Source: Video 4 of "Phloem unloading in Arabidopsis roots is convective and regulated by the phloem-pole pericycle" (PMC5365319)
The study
The authors combine imaging of living, intact roots, 3D electron microscopy and modelling to ask how small solutes and large proteins leave the phloem near the root tip. There, transport runs through files of narrow protophloem sieve elements, each bordered by companion cells, an immature metaphloem sieve element and two larger phloem-pole pericycle cells.

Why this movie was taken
It belongs to a set following fluorescent proteins of different sizes in real time. The transgenic line (pAtSEOR-AtSEOR-yfp) makes SEOR-YFP (112 kDa, yellow), a sieve element protein produced in young sieve elements that remains there as aggregates after the nucleus is lost. Single confocal time-lapse panel, root axis horizontal. The printed clock, apparently h:mm:ss, runs from 0:00:00 to 1:47:28. No scale bar is visible and the tip direction is not labelled. The set used photobleaching, but whether this root was bleached is not stated.

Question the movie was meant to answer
Where is SEOR-YFP in the root tip, and how do its position, form and brightness change over time, if at all?

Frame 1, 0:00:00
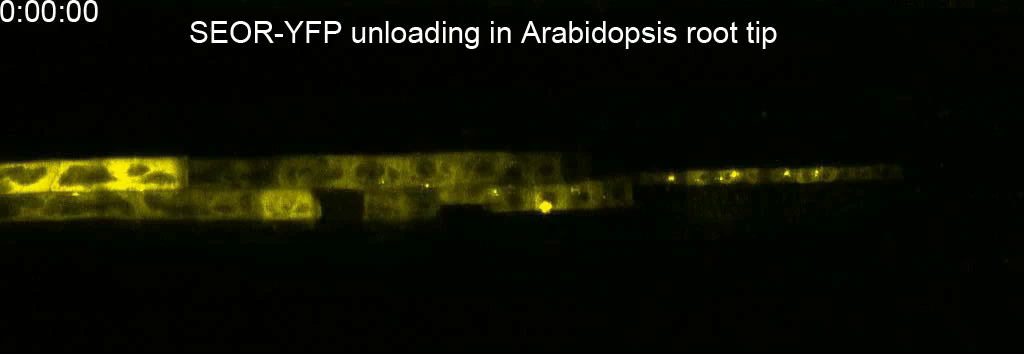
Near the root tip, protophloem sieve elements deliver solutes and proteins that must leave through plasmodesmata into neighbouring cells, which pass resources on to growing tissue. SEOR-YFP tests the upper end of this route: at 112 kDa it far exceeds the size usually expected to pass simple plasmodesmata, and it is made in young sieve elements, where it aggregates. The question is whether any stays soluble and escapes, and whether that escape is steady or intermittent.

At the start, SEOR-YFP occupies two kinds of cell. A narrow file of short cells, probably young protophloem sieve elements on the tipward side, holds bright aggregates over weaker diffuse signal. Two files of wider cells, probably phloem-pole pericycle, carry mostly diffuse cytoplasmic protein around dark vacuoles or nuclei, with a few bright spots that may belong to sieve elements alongside. If the promoter is confined to sieve elements, the protein in these wide cells has probably been unloaded, though one frame cannot exclude local expression.

The wide cells are unequally filled: strongly labelled cells end sharply against dim ones, and nearly empty cells interrupt one file. Such steps suggest limited exchange along the file or uneven supply, although prior bleaching could also create them. Tissue outside these files shows little or no signal.

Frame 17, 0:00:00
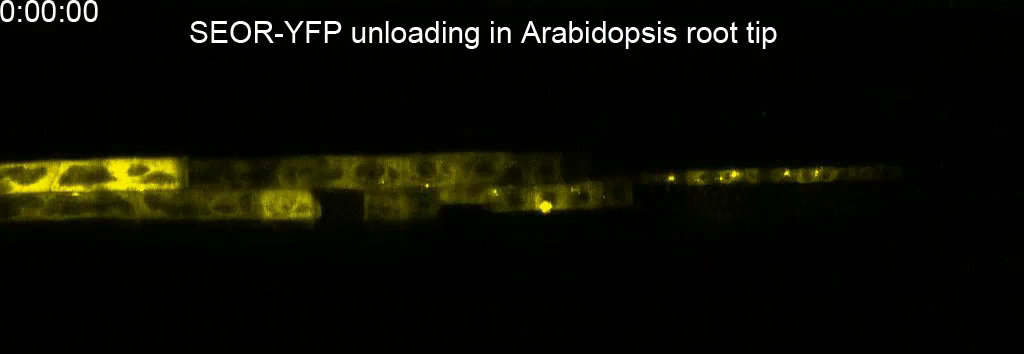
SEOR-YFP has not visibly moved, changed form or changed brightness. The clock still reads 0:00:00, so the two frames probably show the same time point and say nothing yet about whether the protein is static or exchanging slowly. The overall dimming, about a sixth in the brightest cells, affects tissue and empty background together while the clock stands still, so it is a display change and not loss of protein.

The pattern still sets up a useful test. Wide, probably pericycle, cells with plenty of diffuse SEOR-YFP directly adjoin cells that are almost empty. If the protein passes easily between neighbours within a file, these sharp steps should soften. If supply comes mainly from the adjacent sieve element, individual cells could fill without the steps first blurring. The aggregates in the narrow file should stay put if they are anchored or too large to pass through plasmodesmata.

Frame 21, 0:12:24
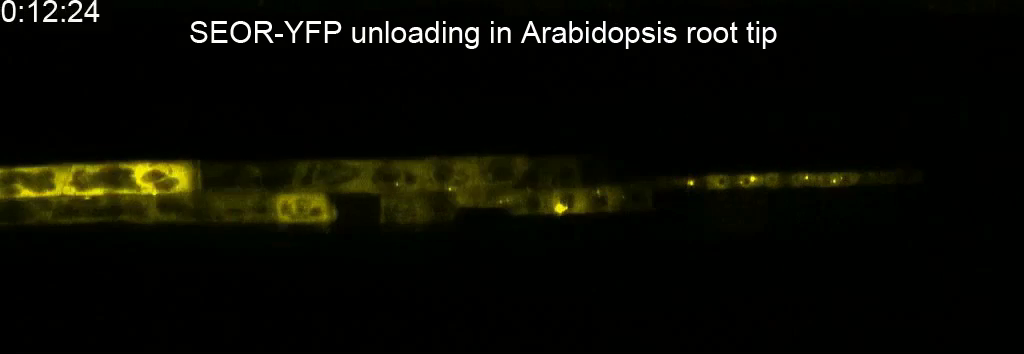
The wide, probably pericycle, cells keep their SEOR-YFP to themselves over these 12 minutes, although it appears mobile inside each cell. In the brightest cells the dark compartments, probably vacuoles, change outline and the labelled cytoplasm around them thins and shifts, as expected of soluble protein in living, moving cytoplasm. Yet these cells still end abruptly against dim neighbours, and the nearly empty cell beside a filled one stays empty. This argues against fast exchange along the file and shows no new filling from the sieve element. The mild dimming of the wide cells could be bleaching or a focus change, so it is not evidence of export.

In the narrow file the aggregates keep roughly their order and spacing, consistent with anchored or slow-moving protein. The tissue also advances toward the presumed tip, with the narrow file moving further than the bright wide cells, so cells between them are probably elongating.

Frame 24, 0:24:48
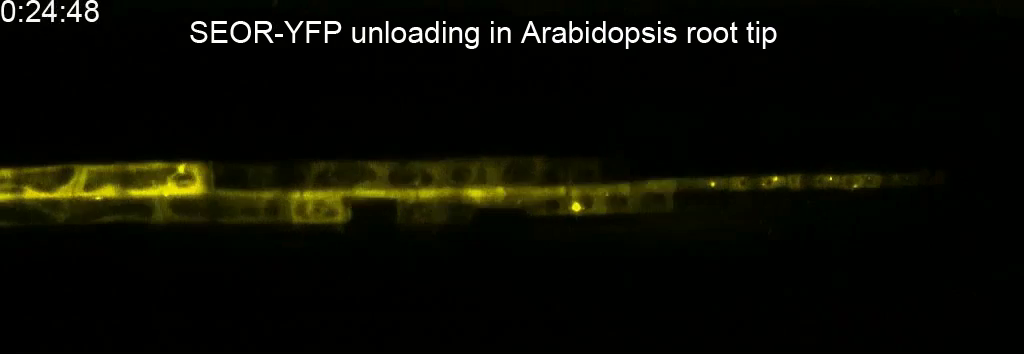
A stretch of sieve tube between the two wide files has filled with SEOR-YFP, from the shootward side toward the tip. At 0:16:32 no strand stood out; at 0:20:40 a faint one appears along the shootward part only, and by 0:24:48 a thin, nearly unbroken strand, brightest shootward and fading tipward, reaches toward the narrow file. Neighbouring cells keep their outlines, so a focus shift is not the simplest explanation. Such rapid, long-range filling suggests a pulse of soluble protein carried by flow through open sieve plates; its source is not resolved. A narrow dark break across the strand is possibly a sieve plate. The strand's alignment with the narrow file supports calling that file immature sieve elements, whose aggregates keep their order.

Most wide cells have not responded: the empty cell stays dark and the sharp steps persist. Only the dim wide cell at the tipward end of one file brightens slightly around its dark nucleus, possibly the first trace of unloading, though haze rises nearby too. In the brightest cells the vacuolar spaces enlarge and labelled cytoplasm thins into strands and a peripheral layer, probably reflecting vacuole growth during elongation.

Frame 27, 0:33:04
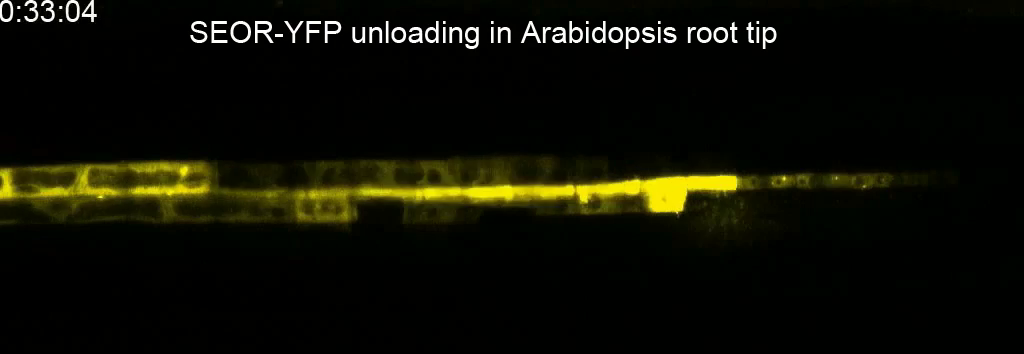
SEOR-YFP has now apparently left the sieve tube in a discrete burst. As the pulse reached the terminal sieve elements between 0:24:48 and 0:28:56, the dim wide cell beside them, probably phloem-pole pericycle, brightened nearly tenfold to saturation, while its shootward neighbour in the same file stayed dim. Filling one cell within about four minutes suggests direct, wide-aperture transfer from the adjoining sieve element rather than spread along the file or slow local synthesis. Funnel-shaped plasmodesmata are reported at this interface [PMC8879574] and would suit such transfer. This supports uneven supply as a cause of the sharp steps seen from the start.

By 0:33:04 the sieve tube shootward has brightened strongly too, so supply continues, though signal saturation hides exact amounts. The bright contents stop at a sharp boundary; beyond it, narrow cells retain dark compartments, probably nuclei, and aggregates, suggesting that their connecting pores are not yet open. Just shootward of that boundary, an element that held a discrete aggregate is now filled. Since the strand filled tipward, flow from upstream is the likelier source, though protein released on maturing could add to it. Faint speckles beside the filled cell could be further escape or scattered light.

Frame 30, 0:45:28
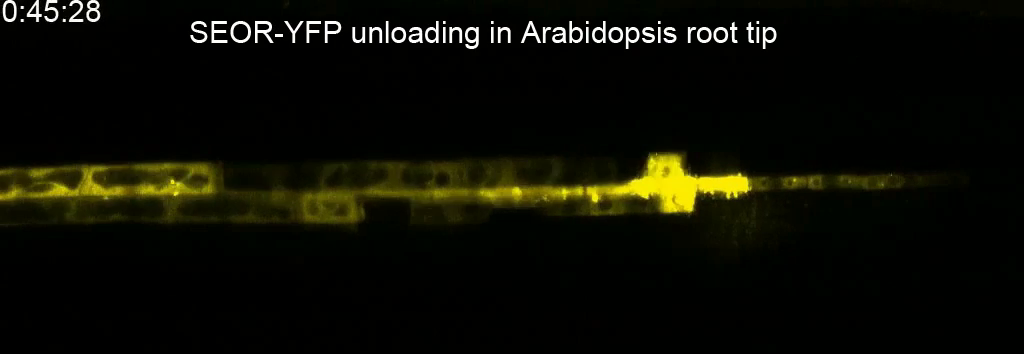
SEOR-YFP has now entered a second wide cell, probably the phloem-pole pericycle cell on the opposite flank of the same sieve element stretch, and it did so in steps. This cell was almost dark at 0:33:04, filled weakly by 0:37:12, held level at 0:41:20, then brightened sharply by 0:45:28. Its neighbours along the file stayed dim, so direct, pulsed transfer from the sieve element fits better than diffusion along the file or steady synthesis. The cytoplasm filled around a dark round body, probably the nucleus, as expected if the fusion is intact and too large for nuclear pores.

The sieve tube shootward dims and becomes beaded while its terminal part stays saturated, consistent with a passing pulse whose contents collect near the tube's end. From 0:37:12 small, fixed projections roughen the terminal elements, possibly protein beginning to aggregate, or entering wall pores or thin neighbouring cells. The tipward boundary still holds, with dimming aggregates in order beyond it.

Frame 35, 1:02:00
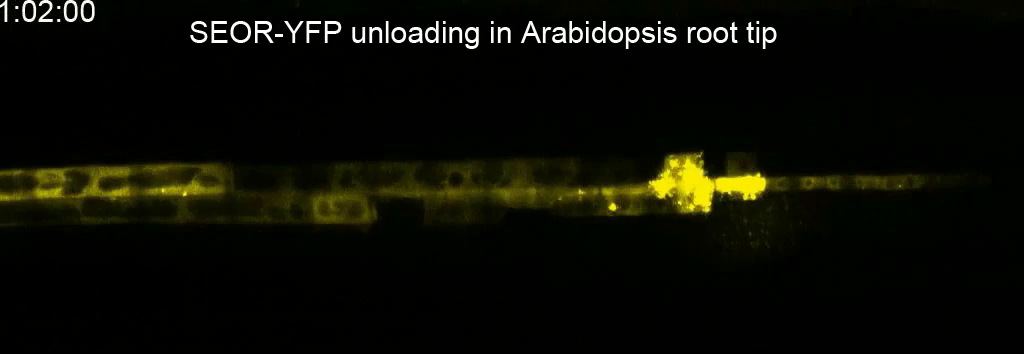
SEOR-YFP that entered the two flanking cells, probably phloem-pole pericycle, is now changing from soluble to aggregated. Their smooth cytoplasmic filling turns grainy by 0:49:36, then gathers into bright clumps, and by 1:02:00 dimmer gaps separate the clumps in the upper-flank cell. Because this protein forms aggregates in sieve elements, the unloaded protein has probably crossed as a soluble form and reassembled once concentrated. Stress or cell damage could also cause clumping, but another root of the same line carries similar bodies in many pericycle cells, small near the immature sieve elements and larger shootward, so it may be usual here. Aggregation would trap the protein, and the neighbours along each file remain sharply dimmer.

Between 0:57:52 and 1:02:00 another wide cell filled faintly beside the tipward bright sieve element, around a dark body that is probably its nucleus. Its abrupt appearance suggests a further discrete unloading event, now further tipward. Meanwhile the strand shootward has faded, so the pulse has probably largely passed or been immobilised. The immature file still holds its boundary, but its aggregates have become fewer and dimmer.

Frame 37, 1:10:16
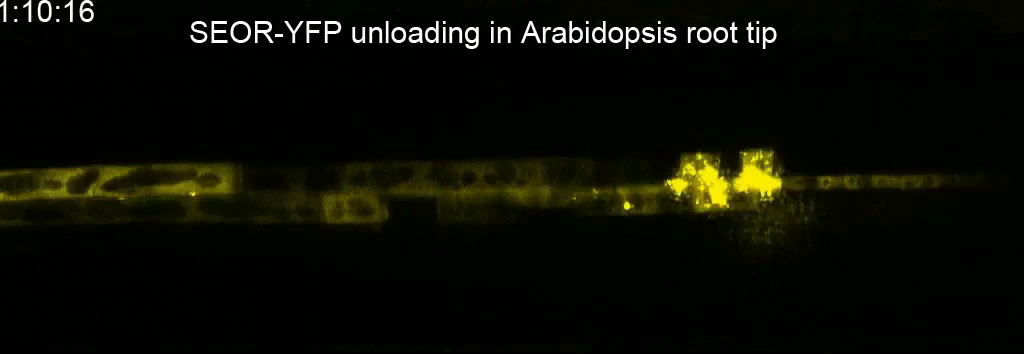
SEOR-YFP has now flooded the third wide cell, probably phloem-pole pericycle, completing the unloading event whose faint start was visible at 1:02:00, and has partly filled a fourth. The third cell goes from barely labelled to near saturation by 1:06:08, repeating the weak-then-strong filling of the second. In the same interval the cell on the opposite flank of the same tipward sieve element appears at moderate brightness around a dark, probable nucleus. It directly adjoins the first filled cell, yet showed only haze during the half hour that cell was full. Supply from the shared sieve element, probably through wide plasmodesmata, therefore fits better than spread along the file, although a small tissue shift could have helped bring it into view. The gap between the two upper-flank filled cells also stays dark.

The third cell is grainy as soon as it is full, while the clumps in the first two separate further, so aggregation follows unloading within minutes and probably traps the protein. The fourth cell stays smooth. The sieve tube shootward stays dim, so this burst may draw on protein stored at the tube's end. The tipward boundary holds, and narrow cells beyond it keep their dark, probable nuclei. Outlying speckles strengthen too, which could mean scattered light or escape.

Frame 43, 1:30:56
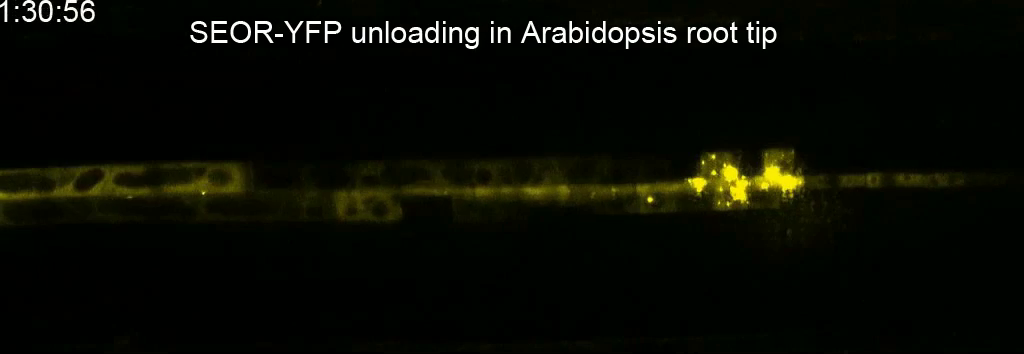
SEOR-YFP unloading has paused: no further wide cell fills during these 20 minutes, while much of the protein already delivered keeps condensing. In the three strongly filled, probably phloem-pole pericycle, cells the diffuse cytoplasmic haze fades and compact clumps stand apart, most clearly in the first cell. The more weakly filled fourth cell stays smooth, as expected if assembly needs high concentration. Neighbours along the files do not brighten, which gives no sign of export along them. Incorporation into aggregates probably removes some haze, but the bright shootward wide cells, which do not clump, also lose over a quarter of their signal, so bleaching, focus or degradation must account for part. Clumps and the isolated spot shootward travel with their cells, as expected of trapped protein.

Shootward, the sieve tube strand stands out modestly better from about 1:18:32. Because its surroundings dim while it holds steady, this could be renewed supply or a small focus change. If it is supply, arrival alone does not trigger a burst. The outlying speckles fade with the bright cells, favouring scattered light over escaped protein.

The tipward boundary holds, but the bright aggregates in the immature file are now almost gone, leaving weak diffuse signal. The filled cells keep their spacing but move away from the shootward wide cells, so the tissue between is probably still elongating.

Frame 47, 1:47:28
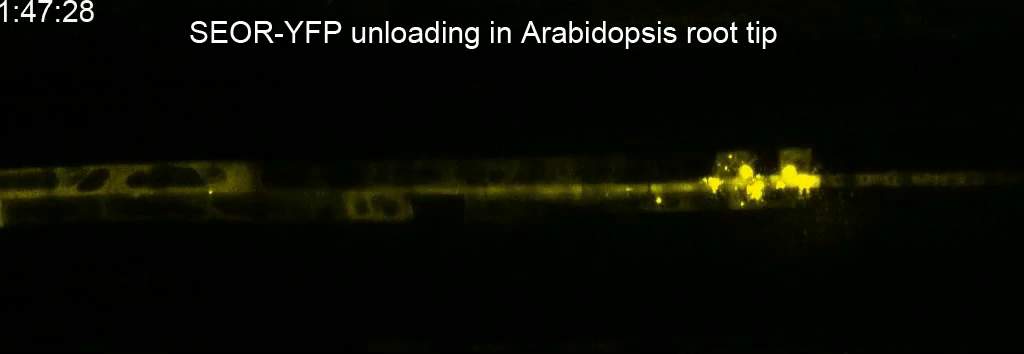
SEOR-YFP unloading remains paused to the end, while the delivered protein consolidates into fewer, compact bodies. In each of the three strongly filled, probably phloem-pole pericycle, cells, one compact mass dominates close to the sieve element. In the two upper-flank cells it becomes distinctly rounded, and smaller spots in the earlier-filled cells thin out. Clumps are probably merging or being gathered by cytoplasmic movement, though focus could hide some spots. A weak diffuse signal persists, so not all the protein is trapped; the fourth cell stays smooth and fades, and the dark cell between the two upper-flank cells still does not fill.

The shootward sieve tube strand persists and brightens in its tipward stretch, just behind the filled cells, while the wide cells dim. This favours protein arriving or collecting near the tube's end, although a focus change could contribute. The narrow dark break across this stretch, visible since the tube first filled, sharpens again and is probably a sieve plate. With protein present and no new burst, release seems gated, dependent on pressure or concentration, or limited by protein that is no longer mobile. The tipward boundary holds, and the growing root still carries the filled cells away from the shootward ones.

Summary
Protophloem sieve elements carry solutes and proteins toward the root tip, where they leave through plasmodesmata, probably into phloem-pole pericycle (PPP) cells. At first, SEOR-YFP sits diffusely in unequally filled wide cells, probably PPP, and as aggregates in a narrow tipward file, probably immature sieve elements. Little changes until a stretch of sieve tube fills from the shootward side toward the tip, faintly at 0:20:40 and clearly by 0:24:48. Wide cells beside its end then fill: one by 0:28:56, one on the opposite flank in steps between 0:37:12 and 0:45:28, and a pair flanking the next sieve element tipward by 1:06:08, one strongly after a faint start at 1:02:00, the other only partly. Other neighbours along the files stay dim, so each was probably supplied directly by the sieve element. From 0:49:36 the protein in the strongly filled cells turns grainy, then condenses into compact bodies by 1:47:28. No further cell fills after 1:10:16, although the sieve tube still holds signal. Throughout, the growing root carries the filled cells away from the shootward ones.

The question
The movie answers this partly. SEOR-YFP lies in sieve elements and in wide flanking cells, so it apparently does not stay confined to sieve elements. Position and brightness change in bursts: 0:12:24 precedes them, 0:45:28 shows a filled tube and two filled cells, and 1:10:16 shows two more. Form changes from smooth to clumped (0:45:28, 1:10:16, 1:47:28). Unequal filling at 0:00:00 may record earlier bursts. Cell identity rests on position and shape, since no second marker is present, but another movie of this line labels the same arrangement as protophloem sieve elements and PPP. Saturation and gradual dimming prevent measuring amounts, the bleaching history is unknown, and this root alone cannot exclude local expression or damage-induced leakage.

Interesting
1. Three strongly filled cells aggregate SEOR-YFP within minutes, whereas the partly filled fourth and the shootward wide cells keep it mostly diffuse. Concentration may drive assembly. In another root of this line, bodies are small near the immature sieve elements, larger shootward and absent further on, so they may also coarsen and then disperse as cells age. The difference is clear, its cause uncertain. Test with unsaturated imaging, a viability dye and a non-aggregating fusion of similar size.

2. The two cells flanking one sieve element fill some 12-16 minutes apart, those flanking the next nearly together but unequally, and the sieve tube retains signal after 1:10:16 without triggering another burst. Plasmodesmata between sieve element and PPP may be gated or pressure-dependent; induced callose in PPP cells is known to block unloading [PMC8879574]. Confidence is moderate for selectivity, low for gating. Test by inducing PPP callose or changing osmotic pressure while imaging SEOR-YFP.

3. In the tipward narrow file, bright aggregates at 0:12:24 dim steadily and have given way to weak diffuse signal by 1:30:56. Those nearest the tube were overtaken by its filled end; the rest may dissolve, bleach or leave focus, and wide cells dim over the same time. Confidence is low. Test with z-stacks and photoconvertible SEOR.

